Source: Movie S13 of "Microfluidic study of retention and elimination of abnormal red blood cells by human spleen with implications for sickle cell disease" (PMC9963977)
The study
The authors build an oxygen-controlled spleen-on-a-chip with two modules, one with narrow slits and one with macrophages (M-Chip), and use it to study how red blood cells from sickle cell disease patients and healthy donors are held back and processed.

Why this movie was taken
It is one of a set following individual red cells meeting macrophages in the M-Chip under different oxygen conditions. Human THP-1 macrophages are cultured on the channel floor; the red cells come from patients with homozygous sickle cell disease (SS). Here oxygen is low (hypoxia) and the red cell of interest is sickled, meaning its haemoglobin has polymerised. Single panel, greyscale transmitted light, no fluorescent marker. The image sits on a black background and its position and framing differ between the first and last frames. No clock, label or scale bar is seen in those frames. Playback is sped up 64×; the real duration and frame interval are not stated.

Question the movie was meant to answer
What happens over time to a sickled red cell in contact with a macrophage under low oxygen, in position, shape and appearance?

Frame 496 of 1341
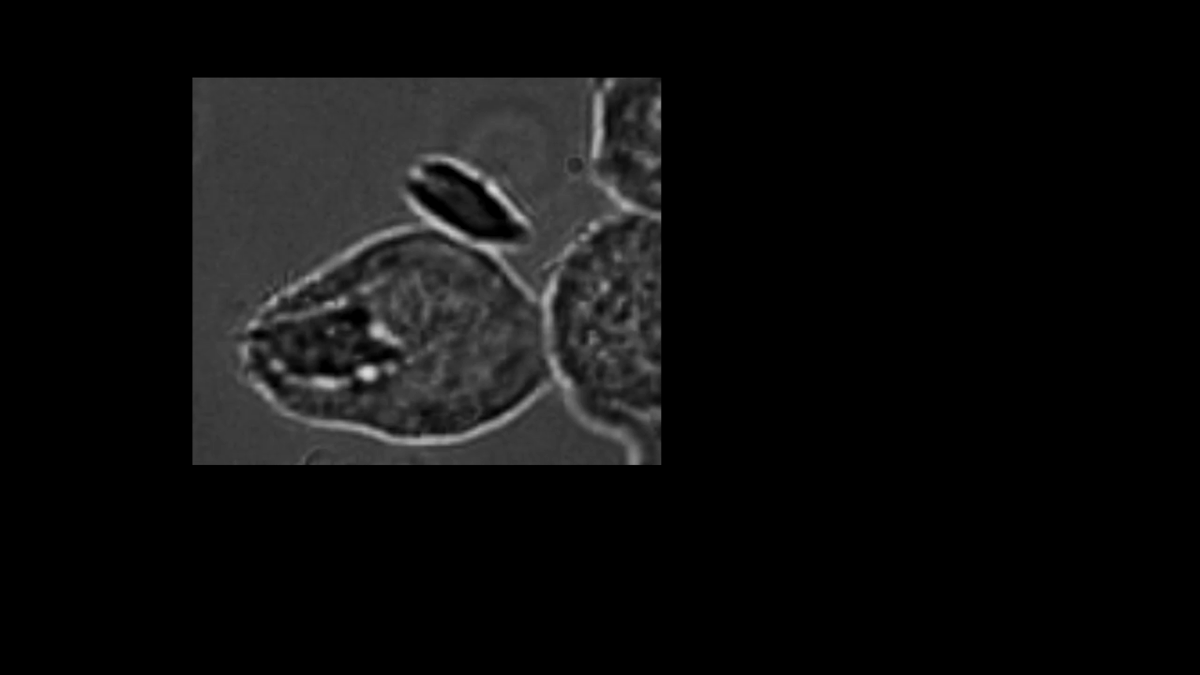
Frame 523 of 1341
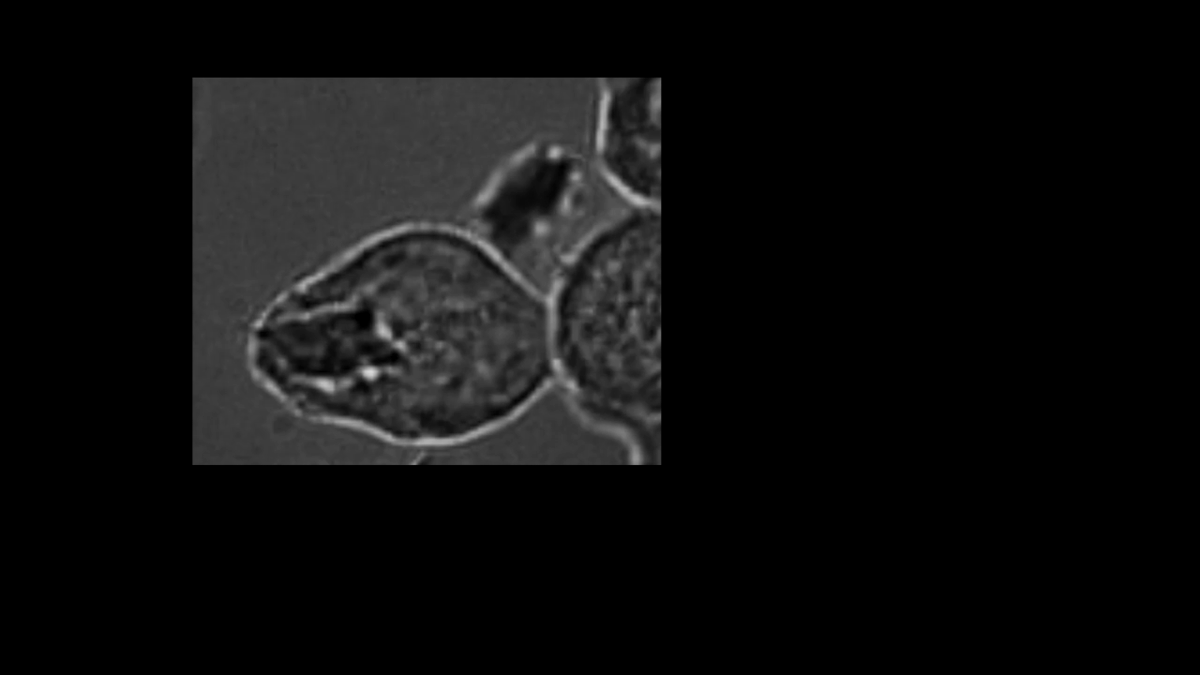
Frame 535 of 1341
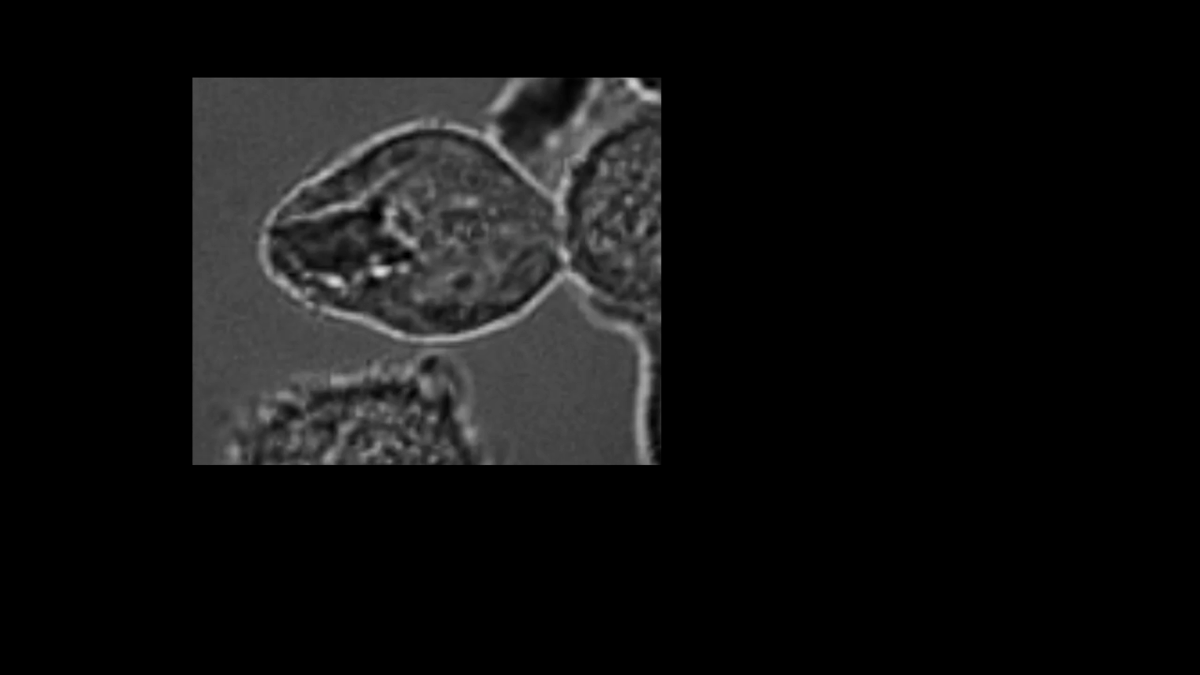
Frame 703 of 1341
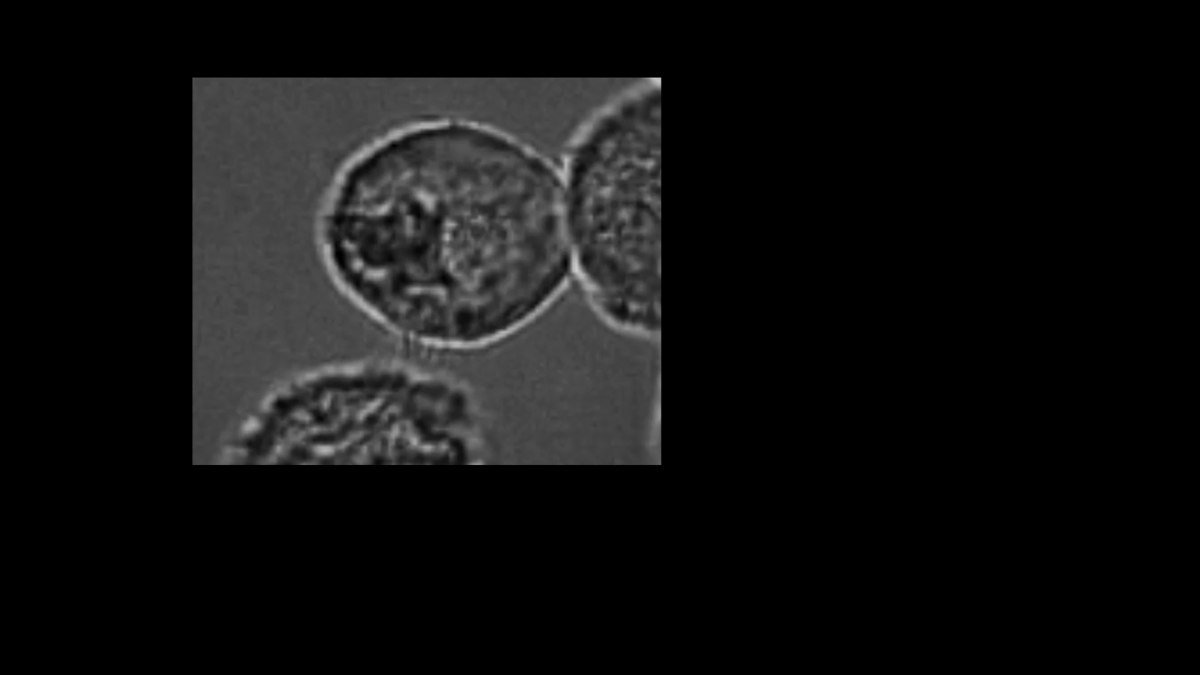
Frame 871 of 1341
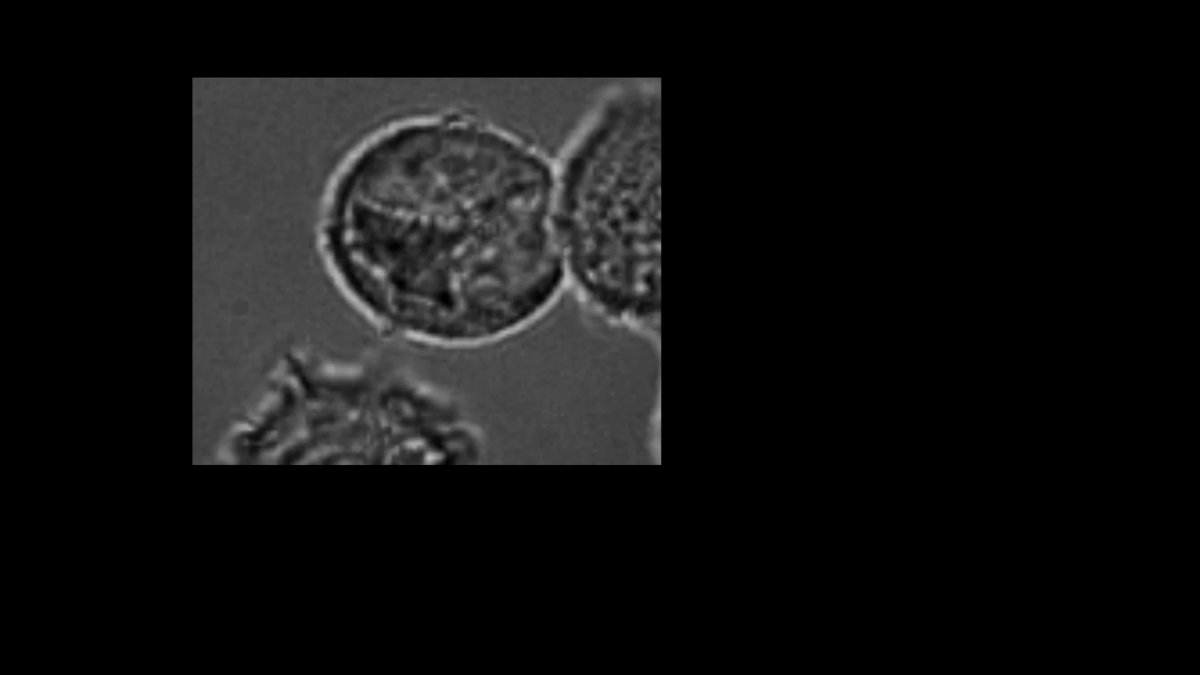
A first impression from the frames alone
The engulfed wedge turns as a rigid body while the macrophage outline hardly changes. Seen: the cargo's upper edge swings slowly by nearly 30 degrees, and its inner end moves toward the lower margin. The straight edges and corners are sharp again by about 842-871. The turn starts while the cell is rounding up, but continues after the outline has settled. It has largely stopped by 988. Inference: torque inside the macrophage acts on a cargo that does not bend, either from motors on the phagosome, cortical flow, or pressure from the nucleus. A shape-locked cargo makes this rotation readable in plain transmitted light, so it could report forces on the phagosome. Tilt out of the focal plane could imitate part of the angle change.

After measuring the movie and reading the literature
Swallowed sickled cell turns inside its macrophage
In one macrophage, a swallowed sickled red cell swung clockwise by roughly 25 to 35 degrees in two steps, the larger while the macrophage was rounding up and the smaller after its outline had settled, and the macrophage's own contents did not turn with it.

What cannot be tested comes first: this is one cell, in one focal plane, without inhibitors or a labelled nucleus. Torque, rigidity and tilt therefore stay open.

What is seen is a turn. After a macrophage closes over a sickled red cell in Movie S13, the dark wedge swings clockwise between frames 538 and 970. Its upper and lower-right edges each turn about 25 degrees and its lower-left edge more. Cargo texture gives 19 to 38 degrees depending on method. Imposed rotations are recovered and the same cargo later reads zero.

The macrophage is not rolling as a whole. Upper cytoplasm reads zero or the opposite sign, as does the right-hand region, although a small lower patch read -5.8. Whether the interior counter-rotates is unsettled.

The turn has two steps. The larger ends by frame 682 while the cell changes from a lemon (aspect ratio 1.42) to nearly round (1.17) and the rim retracts by about 54 pixels. So the title's 'outline hardly changes' fails for most of it. The turn then stalls. A further 10-14 degrees follows at frames 754-826 with the rim still, so the first reader's statement that turning continues after the outline settles holds. 'Rigid' is not established: the tip blunts and registration shows apparent shortening.

The likeliest account of the large step is that a stiff object is carried and realigned as the cell rounds. The evidence is coincidence of epoch and a final alignment with the cortex. Against it, turn rate does not follow rim speed bin by bin, and the second step is unexplained by it. The neighbouring macrophage touches the cell at about that time, which is one candidate; cortical or motor force is another.

One of three other movies shows something similar. In S15 the cargo turns about 20 degrees, but its cytoplasm control is inconclusive. In S14 the cargo holds its angle once inside, and in S11 it fragments. So cargo turning is seen in two of four cargoes, and separated from whole-cell motion in one.

The source paper reports retained sickled shape, not orientation. That macrophages apply actomyosin force to swallowed cargo is known from folded hyphae (PMC8053999), and phagosome rotation is tracked with particles (PMC9512794). What remains is a small, real, unreported example of cargo repositioning, with its cause untested.

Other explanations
1. Active actomyosin or motor force on the phagosome. For: the 754-826 step with steady outline; macrophages are known to exert myosin II-dependent force on internalised cargo (PMC8053999). Against: no cytoskeletal readout; one cell. About 15% as main cause, about 35% as cause of the later step.
2. Tilt, roll or compaction imitating the turn. For: apparent shortening, blunter tip, unequal edge rotation, weak correlation over 541-682. Against: upper and lower-right edges turn equally and texture turns the same way. About 15% as sole cause; some contribution likely.
3. Whole-macrophage rotation. Upper and right texture do not follow. Under 3% in S13; open in S15.
4. Stage, splice or tracking artefact. Frame jumps lie outside the window and controls pass. Under 2%.
5. Contact by the lower macrophage, whose filopodia reach this cell at about 790-802. It overlaps the later step, so it is not excluded for that step.

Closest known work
PMC8053999 (opened, passages): macrophages fold internalised fungal hyphae, dependent on actin and myosin II but not microtubules; it states that immune cells can keep applying mechanical force after internalisation. Same: large stiff cargo moved by the macrophage after uptake. Differs: bending, not turning of a sickled cell. 
PMC9512794 (opened, passages): rotation and translation of 1 um RotSensors in macrophage phagosomes, linked to maturation. Same: phagosome orientation as a readout. Differs: small engineered fluorescent particles. 
PMC9963977 (source, opened): same movie; shape retention, no rotation. 
PMC1524958 (abstract only): magnetic twisting of ingested particles as a cytoskeletal readout. 
Left as new: an unlabelled sickled red cell about half the macrophage's width turning about 20-38 deg after uptake, in one cell, with one weaker parallel.

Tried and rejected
My first version said the wedge's inner end hardly moves; a check shows edge midpoints moving about 25-65 px inward by 682, so the 'pinned inner end' pivot is withdrawn. My first version doubted the later step; long-gap registration supports it. Inner- and lower-left-edge tracks in a check started at wrong coordinates; redone in a check. Outline fit failed at 754, replaced in a check. Upper-edge tracker slips near 700-720. A check gave no output. S15 segmentation and rectangle fits failed after frame 601, replaced by edge fits. Seven searches found no report of this event.

